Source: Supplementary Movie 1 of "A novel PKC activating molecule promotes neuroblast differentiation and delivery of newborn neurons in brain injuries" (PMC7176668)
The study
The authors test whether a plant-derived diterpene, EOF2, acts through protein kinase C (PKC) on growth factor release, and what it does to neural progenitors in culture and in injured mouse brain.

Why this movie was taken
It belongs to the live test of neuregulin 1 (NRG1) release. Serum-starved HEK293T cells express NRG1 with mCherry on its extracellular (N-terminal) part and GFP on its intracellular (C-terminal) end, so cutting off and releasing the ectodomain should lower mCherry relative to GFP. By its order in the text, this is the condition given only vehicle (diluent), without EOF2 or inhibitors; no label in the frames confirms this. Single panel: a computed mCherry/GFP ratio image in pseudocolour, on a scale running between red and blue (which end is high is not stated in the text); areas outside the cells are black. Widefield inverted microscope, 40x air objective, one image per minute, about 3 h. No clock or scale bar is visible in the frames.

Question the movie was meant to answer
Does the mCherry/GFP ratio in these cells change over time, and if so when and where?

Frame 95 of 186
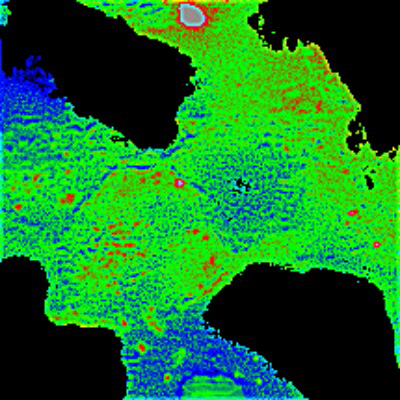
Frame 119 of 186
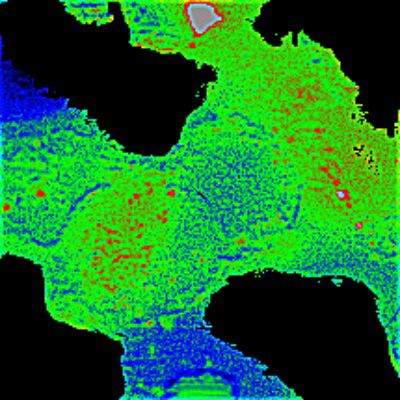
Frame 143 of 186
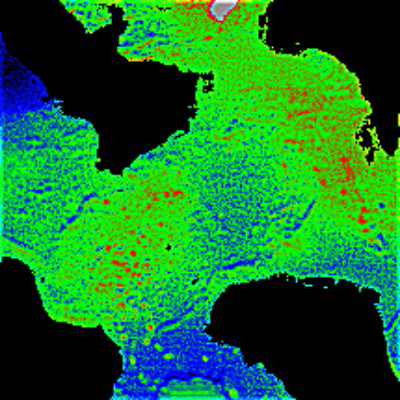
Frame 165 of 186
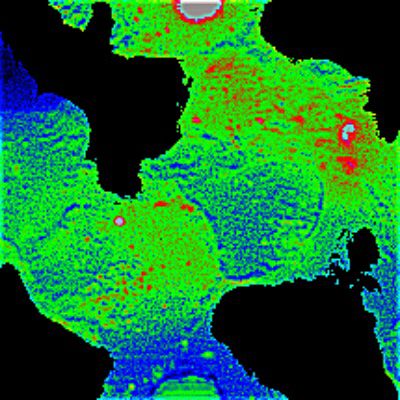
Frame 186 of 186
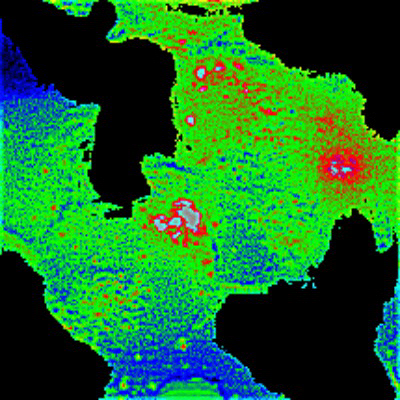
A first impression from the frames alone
Scattered high-ratio puncta line up along one border, then collapse into a single large beyond-scale cluster within about 15 minutes. Seen: for most of the run the puncta are spread through the cell. A few gather at the upper border by frames 159-170, a row follows the border at 175, an irregular beyond-scale mass is present at 180, and it is more compact at 186. The nearby cytoplasm loses its lean toward the punctate end. Smaller groups collected under the same upper border earlier (frames 43-61, 80-96, 117-127) and dispersed each time, so the final site looks like a favoured place that finally holds its cargo. Known: mCherry outlasts GFP in acidic compartments, and starvation can gather lysosomes near the nucleus. Inference: uncleaved or reinternalised NRG1 moves into a lysosome cluster, perhaps around a repositioned centrosome. The cluster is at a cell border and not obviously around a nucleus, which the simple starvation account does not predict. Since mCherry kept inside the cell raises the ratio, this pool could hide surface shedding in whole-cell averages.

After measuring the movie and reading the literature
High-ratio spots merge into one cluster
In one presumably untreated cell, a hazy area with a high red-to-green ratio sharpens within about six minutes into one large cluster at the cell border; gathering vesicles or a local focus change could cause this, and the scattered spots elsewhere in the cell are not used up.

The first reader saw scattered high-ratio puncta in one cell line up along a border and collapse into a single cluster. The tests that would settle the cause (separate channels, acidity marker, z-stack, centrosome or motor marker) cannot be run on these files. The one decisive test that can be run, whether scattered puncta are used up, came out against the claim: local-contrast counts elsewhere in the cell stay at 15-16 per frame before and after.

What is seen, in this one cell, is a real and abrupt change. No connected patch above the magenta level exceeds 18 pixels before frame 175; afterwards the median is 186. Most growth takes about six minutes. Among 48 boxes covering the movie, no other event grows as much in six minutes. Beads lie along the inner side of the border at 175, join from 176, are most compact at 184-185, and re-open at 186.

Before the cluster, the same zone carries a diffuse high-ratio haze. As bright signal rises about tenfold, haze signal falls by more than half. This could be local vesicles gathering, or vesicles above the plane coming into focus. Against simple gathering, puncta in the border zone rise about threefold from frames 150-159 to the end without loss in the rest of the cell that was counted, and total excess rises too. Against focus, control cells show no jump and beads visibly rearrange. I cannot separate these.

The right-hand cell also joins beads into a rod at frames 146-154, without preceding haze, but the rod breaks up by 158. So 2 of about 6 cells show bead joining, and 1 of those 2 keeps a compact cluster. None of five other movies shows an equivalent patch in the NRG1 or TGF-alpha conditions sampled. The field also contains stray bright material: a saturated body crosses a corner at frames 17-19.

The likely ingredients are known. The sensor's authors reported mCherry-only dots in the same cell line, abolished by bafilomycin and linked to Rab7 compartments. Starvation places lysosomes near the nucleus. Applying this to our beads is inference. What is left as new is only the speed and bead-row geometry.

The source paper prints the cluster in its 180 min vehicle panel without comment and says the ratio did not vary, although its own curve falls to about 92%. A local high ratio in this reporter need not report shedding, but whether such pools hide shedding in averages is untested.

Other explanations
Shares are for the main cause.
1. Local focus or thickness change (about 40%). For: haze-to-bright exchange in place, rise in total excess and puncta, widefield optics. Against: no mask shift above 0.6 half-pixels at 174-176 and flat fine texture in control cells; texture near the cluster is also nearly flat (11.3 to 12.7). These exclude a field-wide jump, not a local height change.
2. Bright body or debris arriving on top (about 7%). For: a large saturated body crosses the upper corner at frames 17-19 and is almost gone by 20, so floating bright objects do occur here. Against: this cluster assembles from beads and follows the border.
3. Ratio inflation from dim signal or background subtraction (about 5%). For: mask holes lie next to it. Against: discrete beads persist over 11 frames.
4. Whole-cell collection of scattered puncta (about 2%). Against: counts elsewhere do not fall.
5. Local GFP loss without movement (under 5%). Cannot be separated without the channels.

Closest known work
PMC4929465 (opened), nearest: same sensor design, HEK293T, starved, one image per minute. Reports frequent intracellular mCherry-only dots, assigned to endocytosis and GFP quenching with bafilomycin and Rab7 evidence, and says that such mCherry accumulation partly raises soma ratios in fish. Left as new: dots joining into a bead row and cluster within minutes, which I did not find in the passages read; its movies were not seen.
PMC8938454 (opened): serum or amino-acid starvation places lysosomes near the nucleus through RUFY3/JIP4/dynein; HeLa images, not a bead row at a border.
PMC5691037 (abstract only): TMEM55B/JIP4 collapse of lysosomes to the cell centre.
PMC4448150 (abstract only): T-cell granules gather at a moving centrosome within 2.5 min, so minutes-scale gathering is known.
PMC3931630 (abstract only): lysosomal artefacts of mCherry fusions.

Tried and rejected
Depletion of scattered puncta: no fall in local-contrast counts. Recurrent favoured site: flat counts. Field-wide focus or stage jump at 174-176: none seen. Haze-to-bright exchange: found, but fits both gathering and focus. Spike at the top at frames 18-20: a large saturated body crossing the corner, not part of this event. Masking of shedding in whole-cell averages: not testable from one cell. Limits: colour table approximated (median residual about 12), fixed boxes rather than tracked cells, puncta not individually linked between frames, ratios clipped at 2.2.

